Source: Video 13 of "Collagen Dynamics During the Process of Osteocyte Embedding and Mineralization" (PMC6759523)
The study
The authors made mice carrying both a fluorescent collagen and a reporter for cells becoming osteocytes, grew primary calvarial (skull bone) cells from the pups in osteogenic medium, and filmed them for up to two weeks to see how collagen is assembled and how osteocytes come to be embedded in it.

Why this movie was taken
It is one of several that follow individual marked cells. Green is GFPtopaz-tagged type I collagen. Red is tdTomato, switched on by Dmp1-Cre, marking late osteoblasts, preosteocytes and osteocytes. There is a single merged panel, and a white arrowhead marks the featured cell. Widefield fluorescence, 20x objective; the methods give one image every 30 min. The printed clock runs from 6.0 to 9.0 days of culture. No scale bar is visible in the frames supplied.

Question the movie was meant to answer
How do the marked tdTomato-positive cell and the collagen around it behave over these three days?

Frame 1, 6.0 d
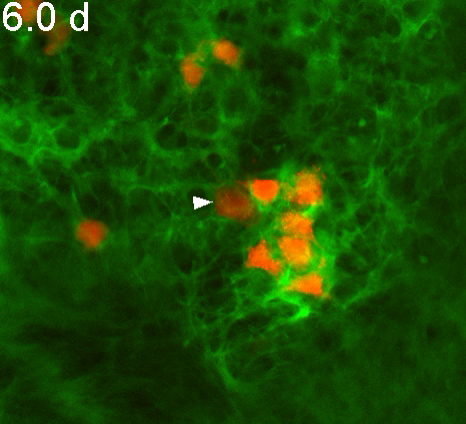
Osteoblasts in this calvarial culture are building a bone-like matrix: they secrete type I procollagen, which is trimmed outside the cell and assembles into fibrils, and in bone some of these cells become surrounded by matrix and mature into osteocytes. GFPtopaz-collagen shows the matrix, plus any collagen still inside cells. Dmp1-Cre permanently switches on tdTomato as cells move toward the osteocyte state, so tdTomato is a historical label and not a cell's current stage; in bone chip cultures, cells labelled this way were seen to migrate out of bone (PMC3765403). The movie asks whether a marked cell stays put while collagen builds around it, or moves and reshapes the matrix itself.

At day 6 the collagen already forms a mesh, with rounded dark gaps probably occupied by unlabelled cells. Matrix is densest around and just beside a cluster of six strongly tdTomato-positive cells, which suggests local deposition by cells of this group, though unlabelled neighbours could contribute. Some of these cells also carry GFP signal, either from procollagen inside them or from matrix above or below, which widefield imaging cannot separate. The arrowed cell borders the cluster, broad and rounded, over a faint oval space in the collagen. Its tdTomato looks much weaker, but it is spread over about twice the area of its nearest neighbour. Flattening therefore explains part of the dimness, so it need not be a recent recruit to the lineage.

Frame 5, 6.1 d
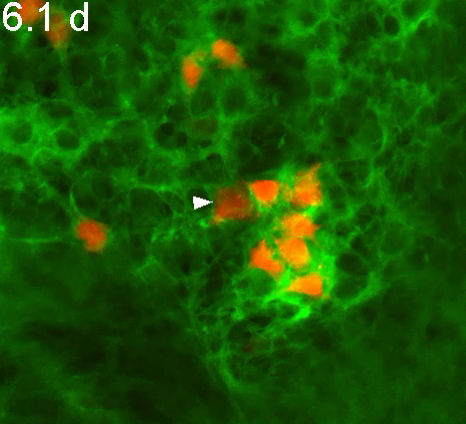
The arrowed cell stays in place but remodels its edge. Over about two hours its rounded outline becomes more angular, and in the latest frame a small, brighter corner pushes out on the side away from the cluster, where tdTomato and GFPtopaz-collagen overlap. This is probably an actin-driven protrusion gripping the local matrix, though thicker cytoplasm at that edge or collagen lying over it would look similar. The rest of the cell remains dim, so nothing yet shows it gaining reporter; its tdTomato is finely speckled, much as it was at day 6, perhaps in vesicles.

The strongly marked neighbours also keep their positions while their edges move: the cell at the cluster's far upper corner draws out a pointed process, and one below it extends a short spike sideways. They are therefore motile at their margins without migrating. The collagen mesh keeps its main strands and cell-sized gaps. It looks brighter across the field by more than a tenth, but so rapid and uniform a gain more likely reflects focus or exposure, so it is weak evidence for new deposition.

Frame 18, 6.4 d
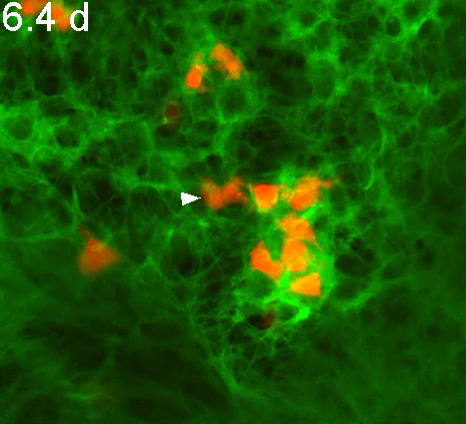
The arrowed cell starts to leave the collagen space it covered at day 6. It pushes across the thin collagen strut that separates this space from the next one, away from the cluster; then its sides draw in and the broad disc becomes a narrow, lobed body with concave edges, probably through actomyosin contraction between a few adhesion sites. As it narrows, part of the space it is leaving shows beneath it as a dark hollow with a collagen rim. The small corner seen earlier did not last, so it was an exploratory protrusion. Its tdTomato is brighter per area mainly because the cell is narrower: its summed signal hardly changes.

Other marked cells move too. The isolated cell well outside the cluster crawls about one body length, spreading a broad front and leaving a thin tail toward its old position. A faint cell between the arrowed cell and the upper pair slips sideways into a neighbouring ringed space that looked empty of tdTomato before, and settles against a strand crossing it. A thin process from one of that pair reached toward it beforehand, then withdrew.

The cluster holds its place and the main collagen strands persist, so cells here are moving within or over a largely stable mesh.

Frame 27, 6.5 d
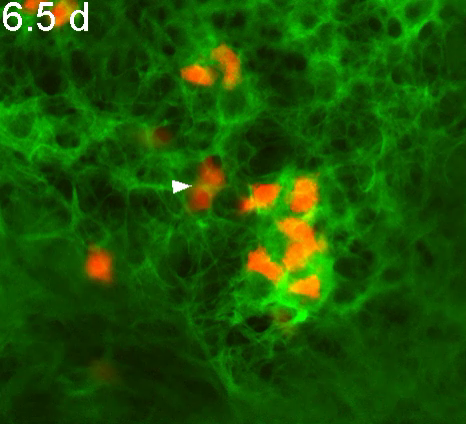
The arrowed cell empties one collagen-lined space and reaches over two others, losing its close apposition to the cluster as it repolarizes. It withdraws the end facing its neighbour, leaving an oval hollow with an intact collagen rim where it had lain. It then lengthens at nearly a right angle: one rounded, tdTomato-rich lobe lies over the adjoining space and the opposite tip covers part of a small, pre-existing round gap. The waist between the lobes crosses the collagen strand that roofs the two larger spaces, so its extra GFP is most simply that strand above or below the cell, although procollagen in the secretory pathway is not excluded. Two nuclei or two overlapping cells would also give two lobes; no mitotic rounding or separation is visible.

The nearest cluster cell sends a process into the vacated space, then shortens it to a blunt tip. The isolated cell loses its tail and compacts late in the interval, so its brightening probably reflects thickness. One of the upper pair swings sideways. The faint cell slides through its ringed space, fills the lower half for a few hours and begins to leave on the far side. The main collagen strands hardly shift, so cells are rearranging faster than the matrix and passing between its existing spaces.

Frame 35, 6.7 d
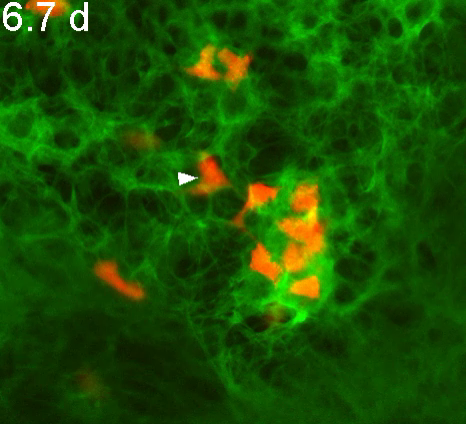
The arrowed cell gathers itself back into one body. Its lower lobe swings sideways and is drawn into the upper one, erasing most of the waist and leaving a compact triangle with a low foot trailing away from the cluster. This favours one cell squeezed through or beneath the mesh over two overlapping cells, though widefield imaging cannot exclude overlap. Contraction between corner adhesions probably drives the merger. Its tdTomato brightens as the lobes join, so thickness or better focus could again explain the gain.

The nearest cluster cell turns its blunt tip into a long, narrow process curving along a collagen gap. By the end a faint thread continues toward the marked cell below. This resembles a forming osteocyte dendrite, but contact is unproven.

The isolated cell stretches from a compact body into a bent rod pointing away from its former tail. The upper pair become angular and nearly enclose a small gap. The main collagen strands barely move, so these shape changes still outpace matrix remodelling.

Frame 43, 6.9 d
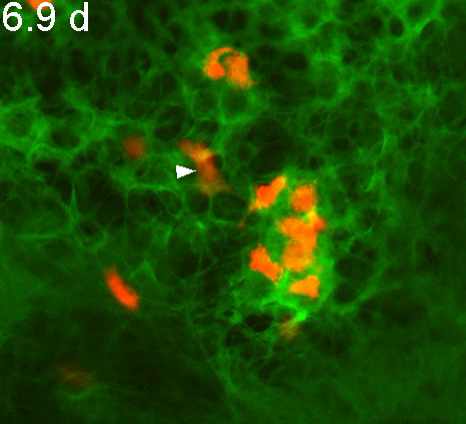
The arrowed cell repolarizes again, now away from the cluster. It withdraws its low foot, then pushes its upper end out along the mesh and becomes a long, waisted body, so its flank clears much of the small round gap its tip had covered. A fine thread still points toward its nearest neighbour. Its tdTomato fades as it lengthens. A stable protein is unlikely to be lost this fast, so the earlier brightening mostly reflected thickness or focus.

The neighbour also reverses polarity. The faint thread toward the cell below disappears, the long process thins to a strand with a small bead near its tip, and the body advances the opposite way, into the collagen along the cluster's edge. The process now looks more like a trailing retraction fibre than the forming dendrite suggested earlier.

The upper pair curl around their small gap, one as a thin arc, and the faint cell rounds up. The dim cell below the cluster slips past the dense collagen there, leaving the dark gap at the cluster's base that it had partly occupied. The main strands persist, so marked cells remain mobile within or over matrix they have not visibly reshaped.

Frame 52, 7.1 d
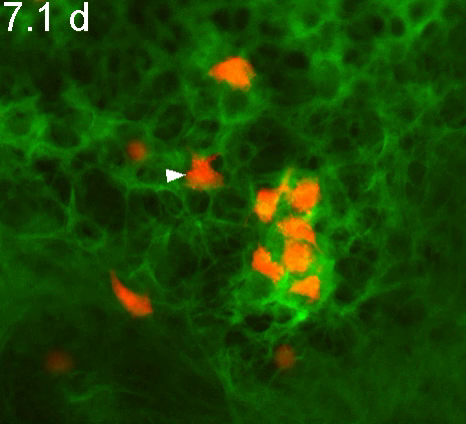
The arrowed cell pulls itself together again instead of advancing. Its upper end withdraws over several hours, its thread toward the cluster disappears, and a short body remains with two horns curving around the small round collagen gap, which is now largely clear of the cell. The horns are probably still anchored to the mesh while the cell contracts. tdTomato brightens on compaction, again consistent with thickness or focus.

The neighbour's advance also fails: its body settles back, its old trailing process fades to a trace, and a slim, GFP-overlapping process is left pointing outward beside the next cluster cell. The dim cell below the cluster does migrate, moving about one body length clear of the dense collagen and rounding. Its GFP overlap falls as it leaves, so much of that signal was probably matrix above or below it.

The upper pair close their gap into one compact body. They began as two bright bodies with only fine threads between them, so two cells sliding over each other explains this at least as well as one curled cell. The isolated cell broadens its front and tapers its rear. The main strands still hold.

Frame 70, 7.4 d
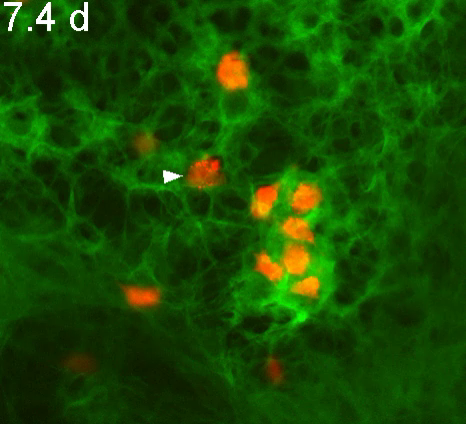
The arrowed cell stops travelling, rounds up and then begins to enter the small collagen gap it had curved around. Its horns are drawn in, leaving a dome with the gap still open beside it; by the end a bright corner spreads over part of that gap. tdTomato in the body dims and becomes clearly punctate. Reporter held in endosomes or lysosomes is one explanation, and surface blebs or ruffles are another; focus is lost for one to two hours, but the puncta return afterward.

The nearest cluster cell swings its outward process into an arch, curls around a collagen-filled space and closes into a compact oval, with GFP concentrated in its lower half. That could be procollagen or overlying matrix. The other cluster cells hold position but look slightly smaller, with more collagen signal visible between them. Osteoblasts do shrink as they become osteocytes, but contraction or dimmer cell edges would look similar.

The isolated cell retracts its tail, compacts, then elongates toward the cluster. The upper cell rounds up, and the main strands persist.

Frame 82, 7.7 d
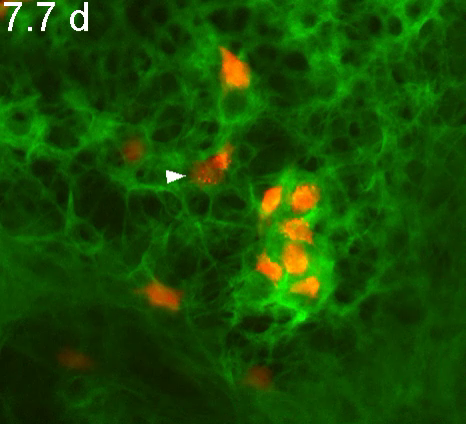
The arrowed cell moves farther into its small collagen gap and becomes polarized. The body shifts about a quarter to a third of its width, its rear edge following, until tdTomato covers most of the gap; its bright corner lengthens beyond it into a tapered process along the neighbouring collagen strand. The rest of the body is dimmer and still punctate. tdTomato-rich cytoplasm may be flowing forward, although a brighter cell overlapping a dim one would look similar. The cell may be settling inside a ready-made space, but widefield imaging cannot tell inside from above or below.

A temporary focus shift helps with depth. The collagen mesh and the arrowed cell's puncta blur together, so that body probably lies at mesh level. The isolated cell and the nearest cluster cell's process sharpen instead, so they probably lie above or below it. Earlier fading of thin processes therefore need not mean retraction.

That cluster cell narrows into a spindle and trails a thin, beaded process along the cluster edge. The isolated cell crawls about half a body length toward the cluster, broad front leading. The faint cell drifts away from the arrowed cell, and the upper cell grows a pointed tip. Once focus returns, the main strands are unchanged.

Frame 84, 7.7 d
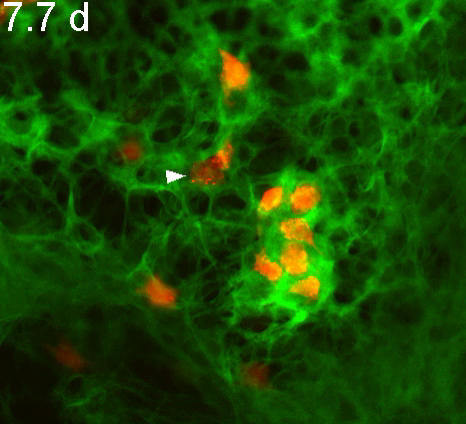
The arrowed cell holds its position and polarity over this roughly one-hour interval: its process still lies along the collagen strand, and its body still covers the small gap. Its tdTomato puncta reappear after another brief focus shift, many near the body's lower edge, so they are real structures, though vesicles and surface blebs remain indistinguishable.

That focus shift again sharpens the isolated cell and the nearest cluster cell while the mesh blurs, and it also resolves the faint cell into a small, pointed body. Several of the more mobile marked cells therefore probably lie above or below the mesh rather than threading through it, while most cluster cells blur with the matrix.

The isolated cell shortens and turns slightly, and the upper cell hooks a thin foot along the rim of the collagen ring beneath it. GFPtopaz-collagen does not brighten everywhere: strands and the dense cluster matrix become brighter and crisper while the gaps become darker, in a single step. That is a gain in contrast, as expected from refocusing or less haze, and not new deposition.

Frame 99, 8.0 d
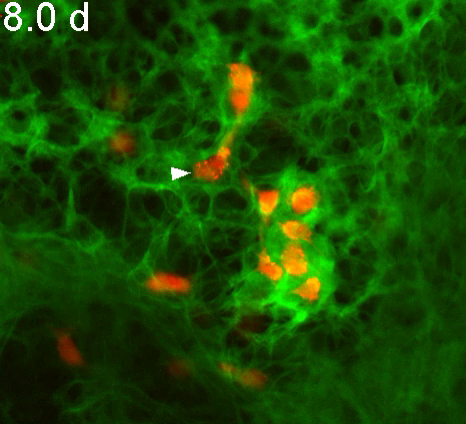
The arrowed cell becomes linked, at least in projection, to the upper marked cell. The upper cell moves down into the collagen ring beneath it, fills most of that opening and becomes a two-lobed column. A faint tdTomato strand then appears between the two and, within about two hours, thickens into a continuous bridge along an existing collagen strand. Both cells probably use that strand as a track, but who contributes most of the bridge, and whether the membranes touch, cannot be resolved. It could mature into a dendritic connection, but earlier threads here were transient. The arrowed body stays over its small gap, still punctate.

The nearest cluster cell broadens into a triangle, keeps a thin thread toward the marked cell below, and late in the interval extends a fine process toward the arrowed cell, stopping short. The isolated cell briefly spreads several arms, then withdraws its rear ones and becomes a rod shifted toward the cluster. Faint marked cells appear below the cluster, one within a dark collagen-lined gap at its base, through arrival, focus or new reporter.

Most collagen strands persist, but not all: in the oval space the arrowed cell vacated, the strands crossing its lower part shift toward the rim and the clear area widens by about a quarter, while the space next to it keeps its size. An unlabelled cell spreading there could push them aside.

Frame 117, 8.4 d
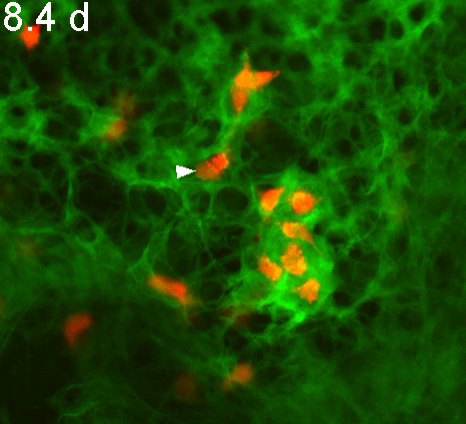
The link between the arrowed and upper cells proves transient. Its tdTomato-rich cytoplasm thins and drains away over several hours, leaving a faint thread by the end, while the GFPtopaz-collagen strand beneath it stays in place and in focus. Retraction therefore explains the loss better than defocus, and the strand probably served as a track rather than a site of stable dendritic contact. The arrowed cell takes in its process and becomes a compact oval, still over its small collagen gap. Its remaining puncta lie mostly in the brighter half facing the former bridge, perhaps where the withdrawn cytoplasm collected.

The upper cell repolarizes away from it: a side bud slowly grows into a long, pointed arm and a short spike rises beside it. The nearest cluster cell also retracts its process toward the arrowed cell. The isolated cell tilts and tapers toward the cluster's base. A second roaming cell, resident in the collagen-poor region since early on day 6, climbs nearly a body length toward the isolated cell, and another marked cell enters from the edge of the field.

Most cluster cells hold position. The matrix is stable in most places, but the space the arrowed cell vacated continues to clear and round up, to about twice its area at 6.5 d, while its neighbour barely changes. Collagen is thus being displaced locally, though no marked cell is there to do it.

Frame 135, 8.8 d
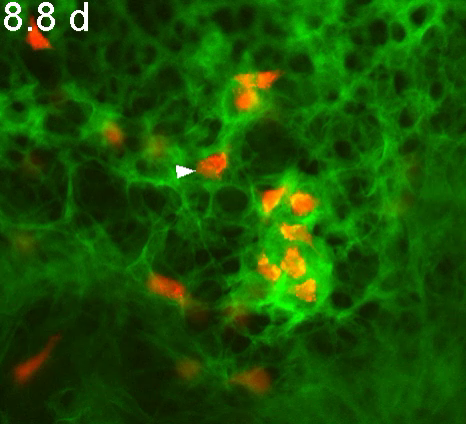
The arrowed cell remains anchored over its small gap and redistributes its contents instead of migrating. The last thread of the old link disappears early in the interval. Its dim half fills in until tdTomato is more even across the body, which favours one cell with shifting thickness over two overlapping ones. Its edge turns knobbly, then smooths into a wedge pointing along the old bridge strand, without rebuilding the link.

Mobility now differs sharply among marked cells. The roaming cell of the collagen-poor region turns back across it, cycling from rod to rounded body to a stretched form whose thin tail points the way it came. It probably advances by extension and rear contraction. A faint cell glides toward the arrowed cell, while the isolated cell stalls as a blunt block.

The upper cell loses its spike and separates into a side arm and a rounded lower lobe joined by a narrow neck, with the lobe still inside the collagen ring in projection; two overlapping cells again seem plausible. The cluster and main collagen strands barely change; residence beside dense matrix fits progressive embedding but does not prove it.

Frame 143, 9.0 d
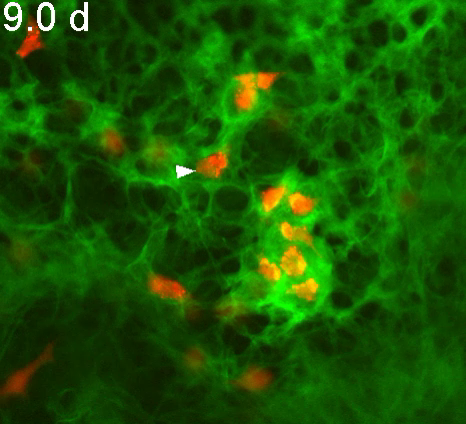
The arrowed cell ends the movie still anchored over the small collagen gap beside its strand, with its cytoplasm again uneven. The side away from the old bridge dims and roughens, while bright, patchy tdTomato gathers at the end facing it. The evening-out reported earlier was therefore temporary, probably a shift in cell thickness, and no new link forms. The cell now covers little more than half its area at day 6, yet its summed tdTomato has not risen, so it has compacted without evidence of gaining reporter.

The roaming cell in the collagen-poor region keeps moving away from the cluster. Its front broadens and dims, probably by spreading thinner, while its tail stretches and later follows, as expected if adhesions release late at the rear. The isolated cell stays put.

The upper cell's lower lobe lengthens and its neck thickens, weakening the case for two separate cells. Within the cluster, one cell divides its signal between a bright knob and a dim, tapered part, and the lowest extends a blunt spike sideways.

Most collagen strands still hold, and the oval space the arrowed cell left remains open and free of tdTomato. Over three days this cell moved from one collagen-lined space to another about one cell diameter away, shrinking as it settled. That resembles entry into a ready-made lacuna, but enclosure in depth was not shown.

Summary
Osteoblast-lineage cells secrete type I collagen, which assembles outside them into a mesh; some later become enclosed as osteocytes. Dmp1-Cre tdTomato marks entry into that late lineage, not a cell's current stage. At 6.0 d, six strongly marked cells sit in the densest GFPtopaz-collagen, and the broad, dimmer arrowed cell borders them, over an oval collagen-lined space. By 6.5 d it has crossed a collagen strut, vacated that space and become two-lobed, with its tip over a small round gap. It withdraws, curves around this gap, then moves over it from 7.4 d and stays, punctate and increasingly compact. A bridge to the upper marked cell forms along a collagen strand by 8.0 d, is thin by 8.4 d and gone by about 8.6 d. By 9.0 d the arrowed cell covers little more than half its original area, with no gain in summed tdTomato. The isolated cell crawls toward the cluster until about 8.0 d, then stalls; another roams the collagen-poor region throughout. The six cluster cells stay together and look smaller, with more collagen visible between them.

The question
The movie answers this partly. The arrowed cell moves about one cell diameter, from one collagen-lined space to another, mostly by 6.7 d, then makes a last short shift at 7.4-7.7 d and holds position while its edges and contents keep changing. The spaces were there before it arrived and stayed open after it left, so collagen is more stable than the cell. Collagen is not fixed: the vacated space clears to about twice its 6.5 d area by 8.4 d with no marked cell in it, while the adjoining space hardly changes, and part of the mesh far from the cluster shifts by roughly a third to half of a cell diameter. Net collagen accumulation is not shown: field-wide GFP falls by nearly a fifth from 6.4 to 7.1 d and recovers by 9.0 d, and the crisper gaps at 7.7 d appear in one step, as with refocusing. Whether the arrowed cell made or pulled on any collagen is unresolved. Its end state resembles a cell settling in a ready-made lacuna, and the cluster resembles progressive embedding, but widefield images cannot show enclosure in depth, and mineral was not imaged.

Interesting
First, collagen-lined spaces change occupants. The arrowed cell leaves one and takes another; a faint cell enters a ringed space at 6.2 d and leaves by 6.7 d; a dim cell leaves a gap at the cluster's base by about 6.8 d and faint signal returns there from 7.7 d; the upper cell moves into a ring at 7.7-8.0 d. Marked cells might therefore become osteocytes by entering existing spaces as well as by being buried. In another movie of this study two spaces are labelled L1 and L2 and a marked cell moves between them, and in bone chips Dmp1-Cre-labelled cells can migrate out of the bone (PMC3765403). I am fairly sure of the overlaps in projection, but not that the cells are inside. Confocal stacks with a label for all cells would test this.

Second, cluster cells in dense collagen keep their positions while several cells in sparser matrix roam. Dense matrix may restrain them, or less motile cells may deposit more. The association is fairly clear, its cause unknown. Tracking many cells while varying ascorbate or inhibiting collagen crosslinking could help separate these.

Third, the arrowed cell becomes punctate as it enters the gap and compacts. This could mean reporter in lysosomes, surface blebbing, early stress, or the shrinkage expected of a maturing osteocyte. The puncta are real; their identity is uncertain. Lysosome, membrane and viability dyes would distinguish these.

